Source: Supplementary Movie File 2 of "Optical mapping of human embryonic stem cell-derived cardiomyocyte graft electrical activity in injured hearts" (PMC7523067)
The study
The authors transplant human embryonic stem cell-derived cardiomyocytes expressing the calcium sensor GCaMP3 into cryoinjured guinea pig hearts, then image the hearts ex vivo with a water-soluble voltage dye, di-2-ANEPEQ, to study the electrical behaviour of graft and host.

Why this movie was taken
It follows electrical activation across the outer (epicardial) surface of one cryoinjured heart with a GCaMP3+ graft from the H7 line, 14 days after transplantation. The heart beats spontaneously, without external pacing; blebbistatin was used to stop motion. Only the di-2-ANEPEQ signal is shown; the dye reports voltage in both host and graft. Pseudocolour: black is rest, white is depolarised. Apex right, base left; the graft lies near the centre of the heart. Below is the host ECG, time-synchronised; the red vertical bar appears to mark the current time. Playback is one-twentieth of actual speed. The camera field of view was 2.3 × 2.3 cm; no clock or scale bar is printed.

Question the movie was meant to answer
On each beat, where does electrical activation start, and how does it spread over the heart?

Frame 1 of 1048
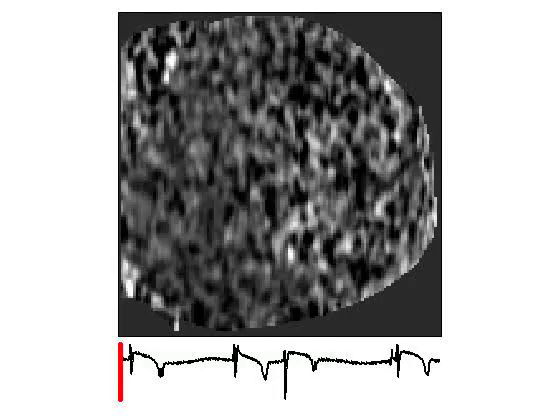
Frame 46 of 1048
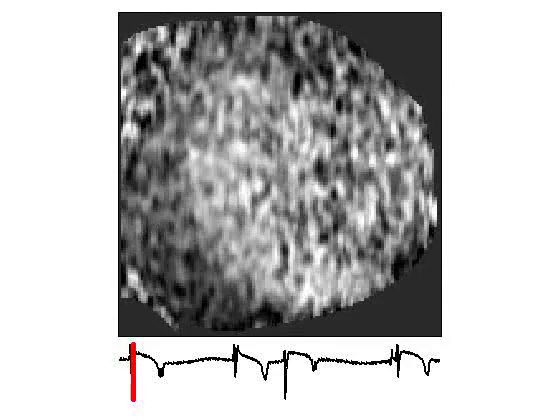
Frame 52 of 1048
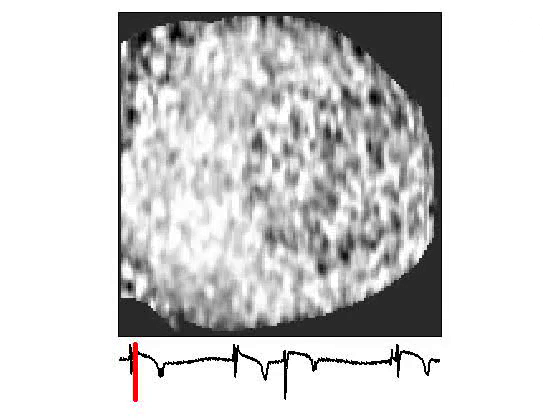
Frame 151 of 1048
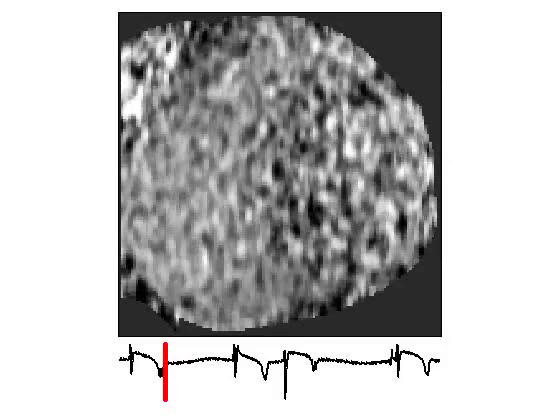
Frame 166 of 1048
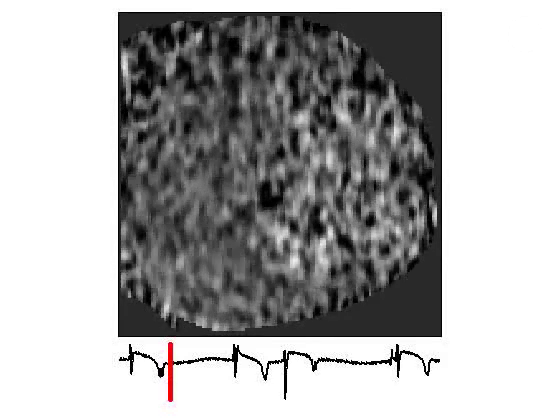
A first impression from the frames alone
Two-step activation: the patch depolarises partway, waits, and only then does a fast host front leave it. Seen: before beat one, di-2-ANEPEQ signal in the patch rises early and holds near a quarter of its plateau for about 20 frames. Before beat two it starts near frames 340-345 and reaches about two-fifths by the QRS near 371. The fast front leaves only near frames 38 and 381, and the base stays at rest meanwhile (compare frames 30 and 359 with 46 and 385). Inference: a rise and hold is not what simple diastolic drift would give. It could mean that a minority of cells under each pixel, probably graft, have already fired, and that the signal is small because resting host cells share the pixel. The wait would then be an exit delay, with a small graft source charging a large host sink through few gap junctions. Slow pacemaker depolarisation, injured host cells or a subsurface start remain possible. The first foot lies at the start of the recording, where temporal filtering could distort it.

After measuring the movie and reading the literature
Likely graft patch fires early before two beats
Before two of four beats in one heart, a patch that matches the transplanted human cells turns partly electrically active roughly 45-65 thousandths of a second before the surrounding muscle fires; the paper already maps this early graft activity, and the proposed 'step, then wait' shape fits only one of the two beats, with the cause of the lag untested.

What cannot be tested comes first. This movie has no graft-only channel, so the graft origin of the early signal rests on location, and the cause of the lag is open.

What is seen: before 2 of 4 beats in one heart, a patch of the injured wall depolarises partway while the base rests. Patch minus base is 0.33 of plateau before beat 1 and 0.26 before beat 2. None of 165 overlapping diastolic windows came close: the largest was 18.5 grey levels, against 46 and 49. The same 6.8 mm patch appears both times (Dice 0.78), where Fig. 4A draws the graft (by eye). The signal is absent before beat 3, which the authors call host-led, and not significant on average before beat 4.

The reader's description holds only in part. Beat 2's amplitude is inflated by a field-wide rise and by white clipping. Beat 1 is step-like: simulated ramps rarely look like it (0.3%). Beat 2 is ramp-like: 0 of 400 simulated single steps look like it, and its active area grows gradually. So 'step, then wait' fits 1 of 2 feet.

Early graft activation sharing pixels with resting host is the best account of the foot. In Movie 1, graft depolarisation lifts the voltage signal in 2 of 2 outlined, uncoupled grafts while host beats ride on it, as the paper shows in Fig. 2D.

Why the host follows late is unsettled. Slow conduction in the graft (below 10 cm/s) could fill the whole lead, but I found no planar spread on either beat (p 0.28 and 0.74), so the spread would have to be patchy or through depth. An exit delay, slow pacemaker depolarisation and coincidental host firing remain. Against graft drive, the host front of beat 2 begins nearly where host-led beat 3 begins, and correlates with it as well as with beat 1. For it, the patch is no later than the earliest host tissue on beats 1, 2 and 4, but later on beat 3.

The paper states that graft leads on beats 1, 2 and 4, and Fig. 4C maps it. What is left is the foot's inconsistent shape and its changing lead: about 28 frames, 28-40, at most 12, and none on beat 3, or roughly 45, 45-65, under 20 and 0 ms on an inferred clock. Fig. S3's graft-free heart shows no obvious foot, but it is uninjured. A mainly reported signal, with a small unreported detail.

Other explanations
Probabilities are for the main cause of the lag.
1) True exit delay from source-sink mismatch (the reader's account), about 0.2. For: beat 1 is a step about 25 frames before the front; the paper describes low, mislocalised Cx43. Against: beat 2 is a ramp without a hold; lead at most 12 frames on beat 4. Needs an uncoupler: cannot be run.
2) Slow pacemaker-type depolarisation, about 0.15. For: beat-2 quadrants ramp together from about frames 341-347; graft upstrokes look slow in electrode and optical traces of Fig. S4. Against: abrupt beat 1; no long ramp before beat 4 despite a long pause.
3) Coincidence: graft fires early, host fires by its own route, about 0.15 (raised after the last test). For: the host's first-activated decile is centred at x192 y213 on beat 2 and x191 y227 on host-led beat 3, nearly the same place; host maps of beats 2 and 3 correlate 0.55, as well as beats 1 and 2 (0.56) and better than beats 2 and 4 (0.37); lead varies. Against: beats 1 and 4 start higher (y185, y183); the patch reaches half-rise no later than the first host decile on beats 1, 2 and 4 but 4 frames after it on beat 3; on beat 4 a P-like deflection precedes QRS by only about 15-18 frames, roughly 25-30 ms against about 90 ms in Fig. 4B, so ordinary sinus conduction is unlikely on that beat.
4) Injured or deep host muscle, about 0.07; not separable here.
5) Filter, edge, drift or illumination artefact as sole cause, about 0.03. Against: local, repeated, 0 of 165 null windows, no precursor on beat 3. For: a field-wide shift exists before beat 2, and beat 1 lies at the start of the recording.

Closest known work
Nearest: PMC7523067 (opened, source): same heart, graft-before-host activation stated and mapped. Left as new: the partial foot's differing shape on two beats and the beat-wise change in lead.
PMC12477673 (opened, passages): mini engineered tissues in rabbit heart, QRS-to-calcium delay 89 +/- 50 ms; also a long delay, but host-to-graft, calcium, acute.
PMC6798176 (opened, passages): slow conduction slows optical upstrokes, with a shallow foot along slow paths in mouse heart; no graft.
PMC6864514 (opened, passages): TBX18 spheroids driving a monolayer, source-sink model in vitro; no partial-voltage foot in the passages read.
PMC4244803 (opened, passages): sinoatrial source-sink review.
PMC11358004 (opened, passages): pig grafts as focal arrhythmia origins; no optical graft-to-host delay in passages read.
PMC13382989 (opened, passages): review of graft-host coupling.
PMC10154624 (not opened, abstract only): step-delay at AV node and Purkinje junctions.
Studemann 2024 (Stem Cell Reports): seen only in a reference list; not available to test.

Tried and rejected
Planar spread within the patch: not found, p 0.28 and 0.74, 17 blocks each. Host front origin as proof of graft drive: beat 2 resembles host-led beat 3 as much as beat 1, so my earlier reading by eye that the fronts clearly differ is withdrawn for beat 2. Graft action potential length: H7 APD90 of 272 ms would end near host repolarisation at 1.6 ms per frame, so the small late excess (6-23 levels) decides nothing. Time calibration from beat intervals: interval ratios differ. Atrial timing from the upper-left corner: too noisy. Local upstrokes in Movie 1: colour saturation and host beats confound them.

